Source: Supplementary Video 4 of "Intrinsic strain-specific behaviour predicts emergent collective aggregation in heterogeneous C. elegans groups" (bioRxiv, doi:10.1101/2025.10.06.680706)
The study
The authors place about 40 young adult worms on a round E. coli OP50 food patch, either all of one strain or about 20 each of two strains, and track movement and spacing. Strains are chosen for their grouping tendency in single-strain groups or for their genetic relatedness.

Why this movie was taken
It is the sample mixed-group experiment with N2 (laboratory reference strain) and npr-1 (genetically nearly identical, but with a different grouping tendency). The printed label reads "MIX-2 (npr-1 + N2)", but the paper calls this pair MIX-1. Fluorescent pharyngeal muscle markers identify the strains: red for N2 (orange-red here), green for npr-1 (apparently the cyan here). Only the heads are labelled; bodies (about 1 mm long) are mostly not visible. Single panel; the patch is about 10 mm across, its edge not marked. Recorded at 10 frames per second, played at 10x; no clock or scale bar is seen in the frames supplied.

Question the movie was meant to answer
How do worms of the two strains move and position themselves relative to their own and the other strain when sharing a food patch?

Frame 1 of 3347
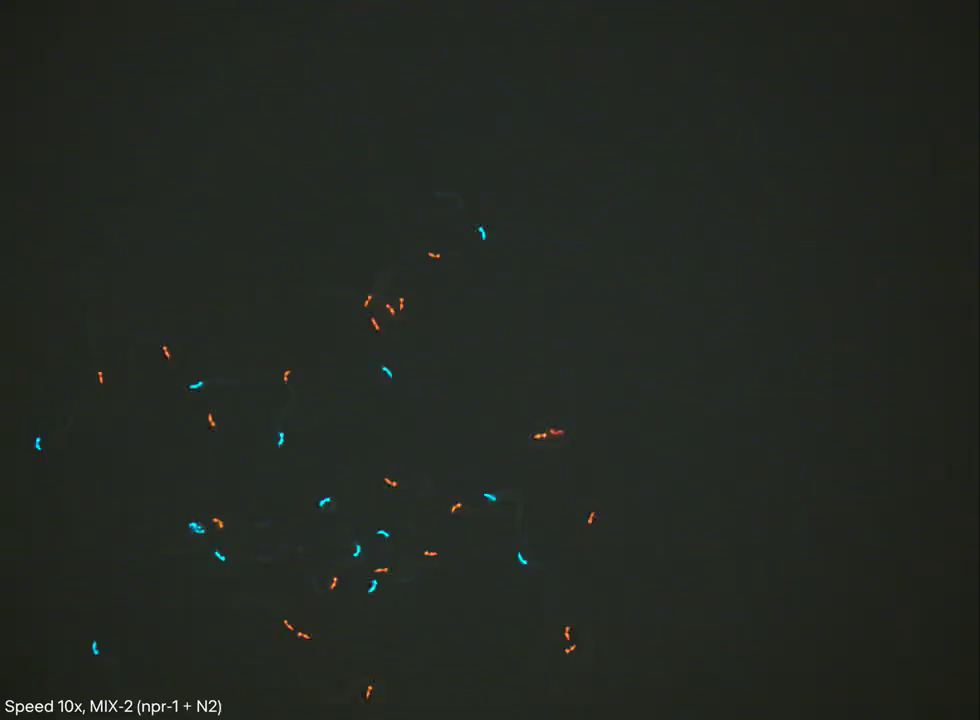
Two nearly identical *C. elegans* strains share a bacterial lawn, and each head is marked by its pharynx, the muscular feeding pump; in many N2 worms the two bulbs and narrow isthmus can be made out. The strains differ mainly in NPR-1, a neuropeptide receptor. In other work, the high-activity N2 form damps the RMG hub neurons, which gather input from oxygen- and pheromone-sensing neurons, so N2 slows on food and feeds mostly alone. When npr-1 function is lost, worms keep moving fast on food, avoid ambient oxygen, and gather in clumps, often at the thick lawn border where oxygen is low. The mixture tests whether each worm follows its own tendency or is changed by its neighbours: npr-1 worms might clump among themselves, recruit N2, or be hindered by them.

At the start the population is dispersed and intermingled, with no large aggregate. I count roughly 23 N2 and 15 npr-1 heads, most well separated, with both strains spread through the occupied area. Four N2 heads lie near one another, and two npr-1 heads may overlap beside an N2 head, but one frame cannot separate attraction from chance. Because bodies are nearly invisible, body contacts could be missed, and speed cannot yet be judged.

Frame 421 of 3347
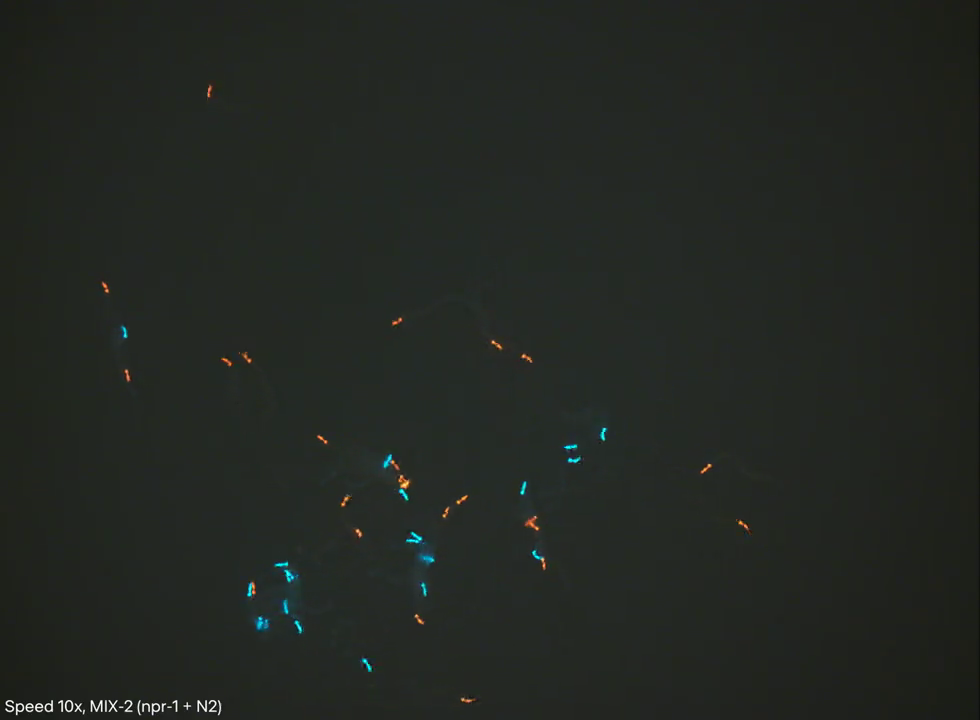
The npr-1 worms have begun to aggregate, mostly with each other. They first roamed separately, then about half collected at one site, packed so tightly that heads overlapped and blurred. That clump has not dispersed: it has opened into a loose ring of seven or eight heads at the same site, with one N2 head on its rim, while other npr-1 form a central string and pairs farther out. A clump that changes shape but keeps its place fits fast-moving worms that jostle, leave and return. In other work, npr-1 worms reverse more often where neighbours are dense, a response thought to hold them in clumps, with oxygen the likeliest cue (PMC6522220); that probably operates here, though oxygen is not measured.

The clump's near-purity need not mean that N2 avoid it. It covers a small area, and the few N2 met there are about as dense as just around it, so npr-1 gathering alone could explain it. N2 worms remain more widely scattered, but some sit against npr-1 heads or overlap one another in the small central groups. This could be recruitment, or chance collisions in a crowded area. About 20 npr-1 heads are now countable, so my earlier 15 probably missed overlapping or out-of-view worms.

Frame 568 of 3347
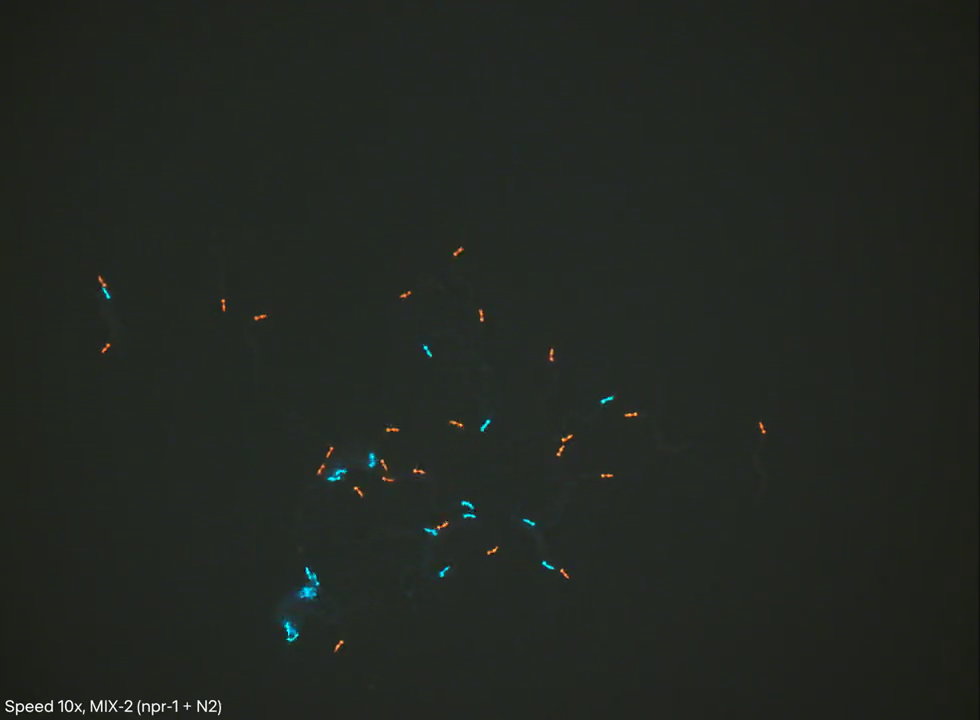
The npr-1 worms keep regrouping: the open ring noted earlier drew together again, in the same place, into a dense, hazy knot of overlapping heads, then split into two tight groups still beside each other. N2 heads pass its edge but rarely enter, so this clump stays almost pure npr-1. Meanwhile the central npr-1 string broke up into pairs and singles, and some npr-1 worms ranged out across the patch. Clumps therefore persist while their members probably turn over.

The central mixed group behaved differently. Several N2 heads packed around a few npr-1 heads, stayed close for part of the interval, then spread into a loose ring. Contact with npr-1 worms may briefly hold N2, but crowding at a shared feeding spot would look similar. Elsewhere, two N2 heads and an npr-1 head near the group's outer margin barely moved, as would be expected for N2 feeding slowly. The npr-1 worm's stay there shows that this strain can also linger outside a large clump.

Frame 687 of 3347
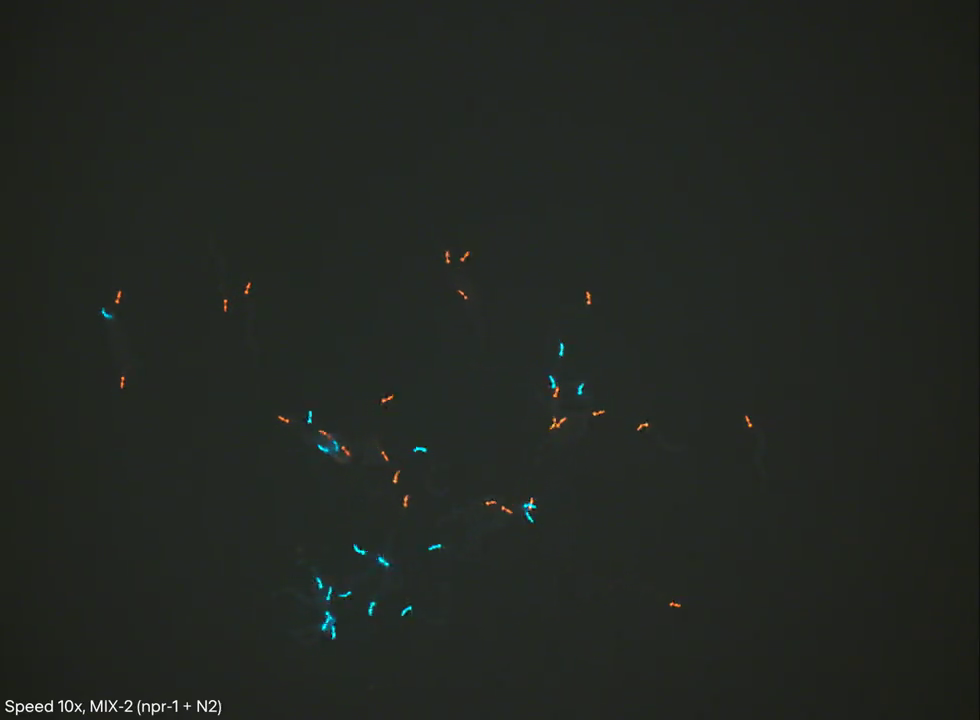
The npr-1 aggregate is fluid yet remains strain-pure: its knots opened into a ring, repacked, spread into an arc, tightened and have now loosened to about 10 or 11 heads with no N2 among them. Several npr-1 heads from the central area moved toward it, so it is probably gaining recruits. One N2 seems to have approached its margin and turned back, which could be avoidance, blockage or simply a change of course.

Npr-1 worms are not confined to their own company. The mixed group retightened, with heads of both strains overlapping, before N2 trailed out of it. A second mixed group also formed, when three npr-1 heads converged beside several N2, then opened. Such repeated assembly makes a single chance collision less likely, but locally thick food could still draw both strains. Peripheral N2 mostly stayed local, consistent with slow feeding, and one npr-1 lingered with them again. Strain separation is therefore strong in the main clump but partial elsewhere.

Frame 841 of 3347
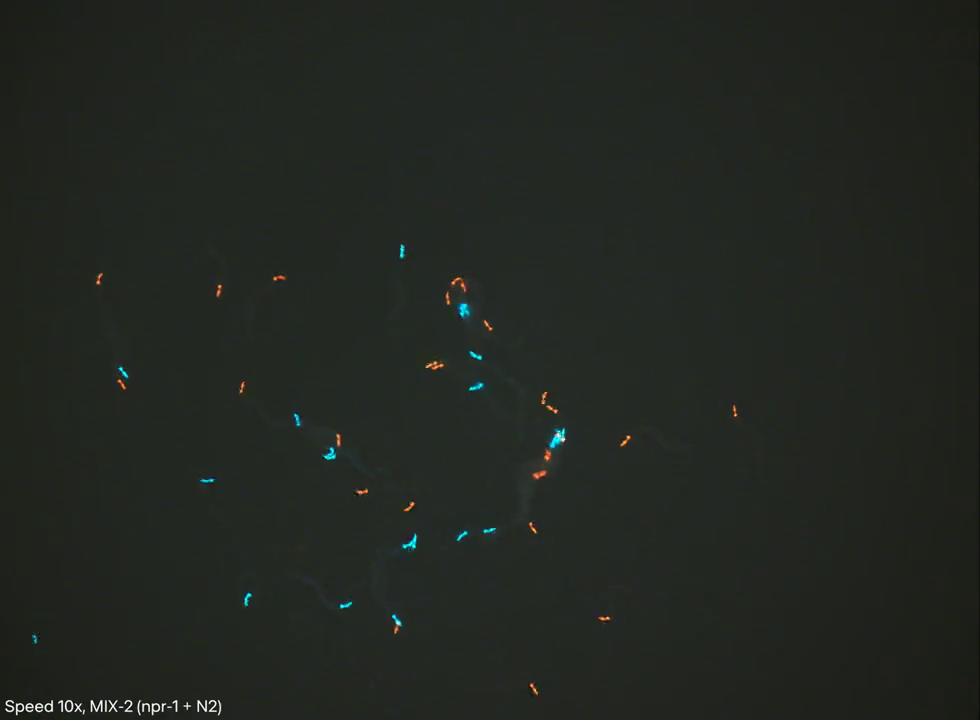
The strain-pure npr-1 aggregate has dissolved, and npr-1 worms now meet in mixed groups, so my guess that it was gaining recruits did not hold. Its members first strung out, several in single file, leaving about three heads there, one overlapping an N2.

Meanwhile npr-1 and N2 heads packed together farther across the patch, stretched along a curved route and repacked, ending as an overlapping npr-1 knot with N2 against its margin. An npr-1 pair reached the outlying N2 trio, and a small npr-1 knot then stayed beside those N2. Since these N2 were already there, npr-1 worms can come to N2, not only the reverse.

Faint lines trail behind many heads and fade soon after a worm has gone by, so most are probably dimly visible bodies rather than lasting furrows. Along the curved route these bodies lie nearly end to end, which means that worms of both strains followed nearly the same path. Following one another, or a strip of thicker food, could thus bring the strains together without a strain preference. Many outlying N2 stayed local, so npr-1 movement probably drove most of this mixing.

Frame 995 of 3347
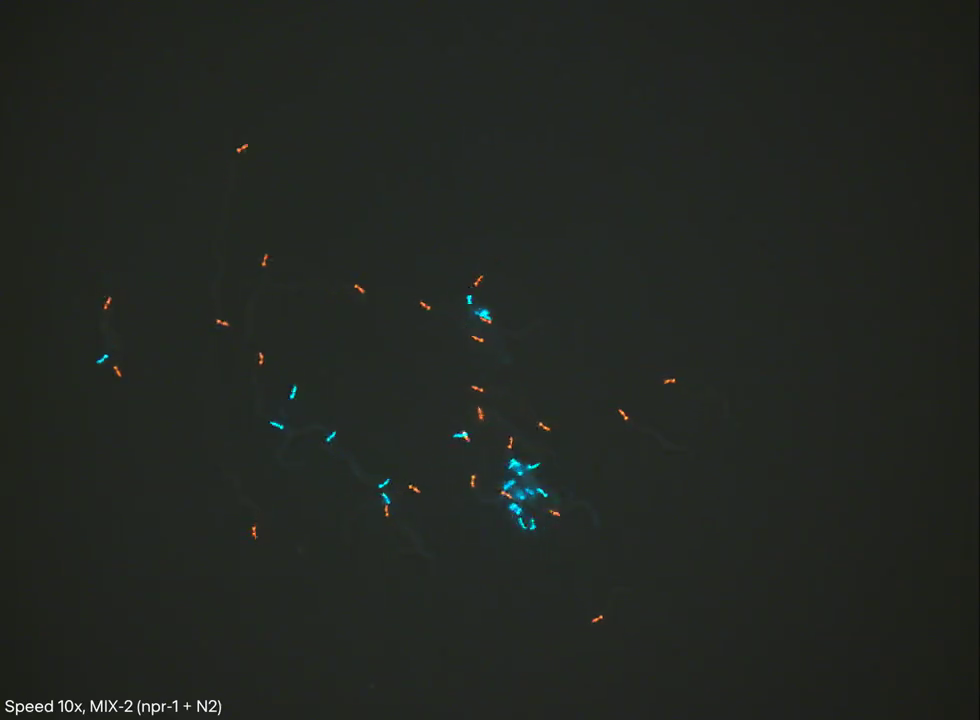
A new npr-1 aggregate has grown out of the mixed knot, and the strains have partly sorted within it. As npr-1 heads left the lower part of the occupied area, the knot lengthened, shifted a short way and drew in more npr-1. Several N2 heads mingled with them while the group opened into a ring, but now about 10 or 11 npr-1 heads dominate, with one clear N2 inside and others at the margin. N2 can therefore enter a clump, but seem to stay less long; N2 hidden in the overlapping, hazy heads could be missed. Probably npr-1 worms turn back on leaving low-oxygen company while N2 feed their way out, though neither oxygen nor individual turning is resolved here.

The smaller mixed group strung out in file, with N2 and npr-1 nose to tail, then partly regathered. This again suggests shared paths or food as a cause of mixing. Most distant N2 remain scattered.

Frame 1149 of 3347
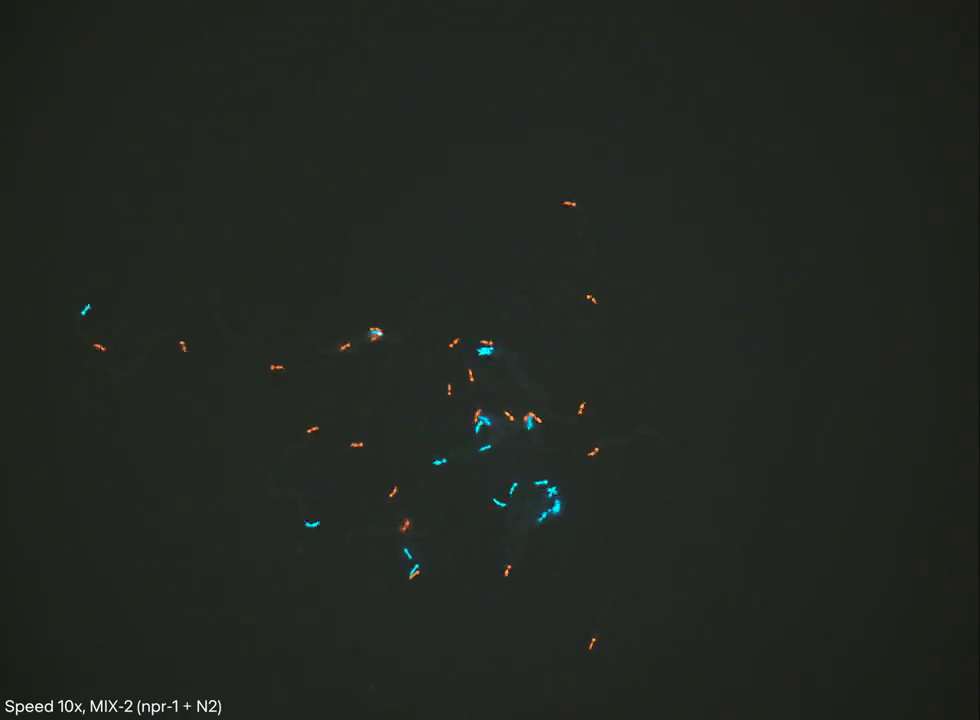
The npr-1 clump broke up and partly re-formed, again sorting mainly by strain. It stretched into an arc of small knots with N2 heads among them, loosened into a broken column of singles and pairs, and now survives near its old position as an open ring of about eight npr-1 heads with no clear N2. An N2 had been against its lower edge shortly before, so the strains do meet there, but N2 again did not stay. Repeated loosening and regathering fits npr-1 worms that keep moving yet probably turn back toward company.

The other npr-1 worms are mostly in small mixed groups: two or three heads overlap N2 at each of several sites, and two or three N2 have closed around a single npr-1. The lack of N2 in the ring need not mean that large clumps exclude them, because N2 lay among these worms while the clump was stretched, and an area this small might hold only one N2 by chance. Several npr-1 heads also travelled in file toward one such meeting place, so worms may be brought together by following one another or a common strip of food.

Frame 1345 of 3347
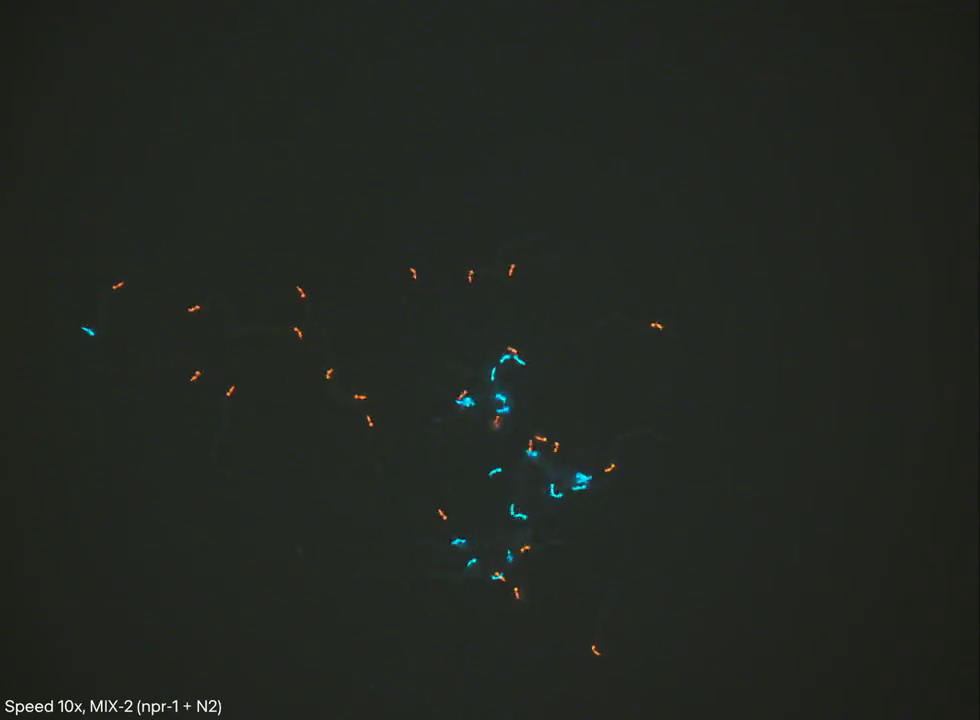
The npr-1 worms lose their large clump but not their company. The ring closed into a dense arc while a second, mixed knot packed just above it; the arc then broke into a column of small knots, briefly regathered, and separated into pairs, threes and singles. Nearly all npr-1 heads remain within one central band, so short-lived contacts and probable turning back toward neighbours may hold a loose population together without a stable clump. Thicker food there could do the same.

N2 heads overlapped the arc, packed against the upper npr-1 knot and later mingled with the regathered npr-1, so dense npr-1 groups do not keep N2 out. N2 again did not accumulate: a few now touch or adjoin npr-1 groups, while more than half are widely spaced outside the band, mostly on one side. That fits a weaker tendency to remain after contact rather than an inability to enter.

One npr-1 worm still moves locally among far-side N2, so strain alone does not dictate position.

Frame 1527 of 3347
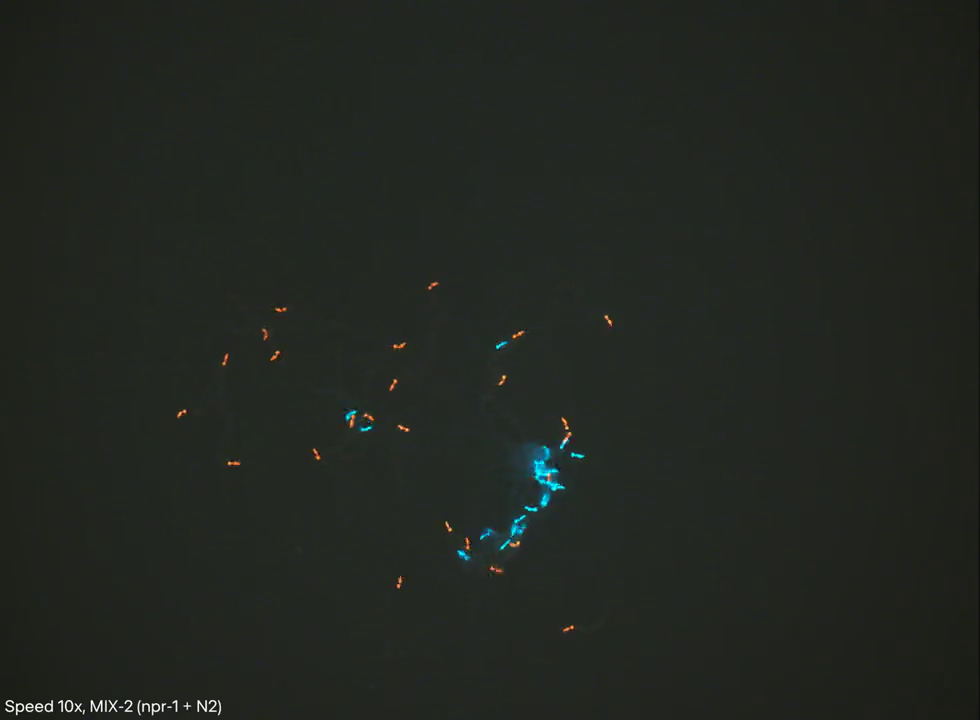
The npr-1 worms have condensed again, drawing their loose band into a chain of overlapping heads. They packed into knots along a curved arc, opened into pairs and singles, then repacked within the same general area, with the densest knot now at the end nearer most of the dispersed N2. All but about three npr-1 heads lie in or beside this chain. Rebuilding after dispersal favours active retention, probably npr-1 worms turning back toward low-oxygen company, though food could give the arc its shape.

N2 overlapped the knots while they were tight, but only one is clear inside the dense part now, with several along the margins and ends. About 18 of roughly 25 N2 lie elsewhere. Several of these briefly formed a loose file, then spread without clumping, so proximity alone does not hold N2 together.

The lone far-side npr-1 travelled inward and is probably one of two npr-1 heads now circling closely with two N2. Mixed contact thus continues outside the clump.

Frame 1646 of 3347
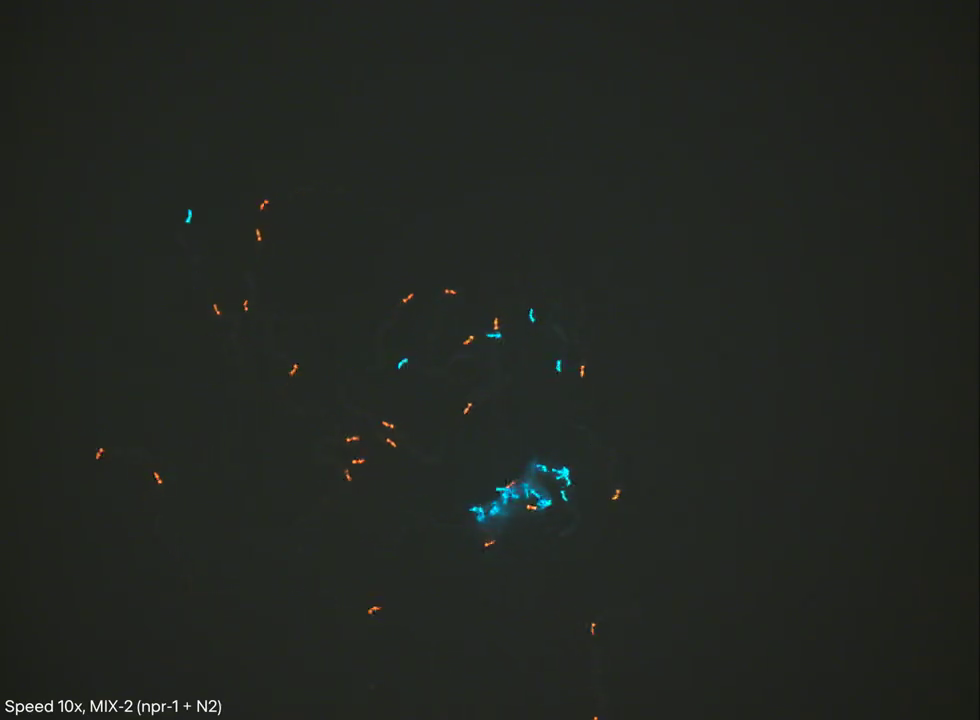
The npr-1 worms now keep one aggregate going throughout, instead of dispersing and rebuilding it as before. Their chain split into knots, and a few heads strayed from its lower end, but these knots closed up into a shorter, hazy band of roughly 15 overlapping heads in nearly the same place. This persistence strengthens the case for npr-1 worms being held there, though a good feeding spot could also anchor them.

N2 heads kept moving among the knots: at least one was at the clump's core in every sample, and over the interval N2 were about three times as dense there as just around it. Only about two are clear within the band now. Either N2 linger once inside, or newcomers replace those leaving, or both strains favour the same food. Five N2 have just drawn loosely together without npr-1, perhaps by chance.

About five npr-1 remain outside. The circling mixed foursome separated, while close npr-1–N2 contacts recurred at a site above the band. One npr-1 ranged well beyond the others and probably came back toward N2 there; another left for the far side, so departure does not always end in return.

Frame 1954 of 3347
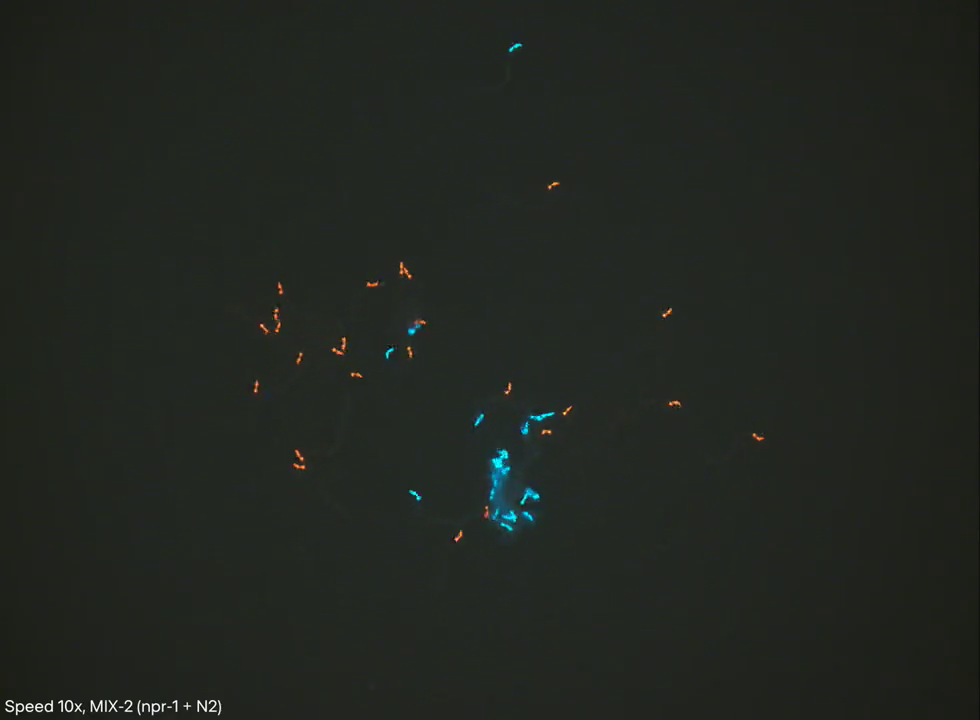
The npr-1 worms have kept their aggregate in nearly the same place while reshaping it, which supports the idea of a persistent clump. The band narrowed and trailed a short tail, packed into a compact block, then strung out heads at both ends before partly regathering into an open, U-shaped group of roughly a dozen. Loosening without full dispersal suggests that npr-1 worms reaching the margin often turn back or are replaced by others, though individual turnover cannot be followed.

One or two N2 heads lay inside the compact clump, at least one blurred, probably because worms were stacked in depth. Now only one is clear at its lower edge, again showing entry without accumulation. N2 also drew into brief files and small knots of their own, which spread again.

About 15 N2 remain away from the clump, with two npr-1 among them. Close npr-1–N2 contact has recurred there at nearly one spot, which shared food or a track could explain as well as social attraction.

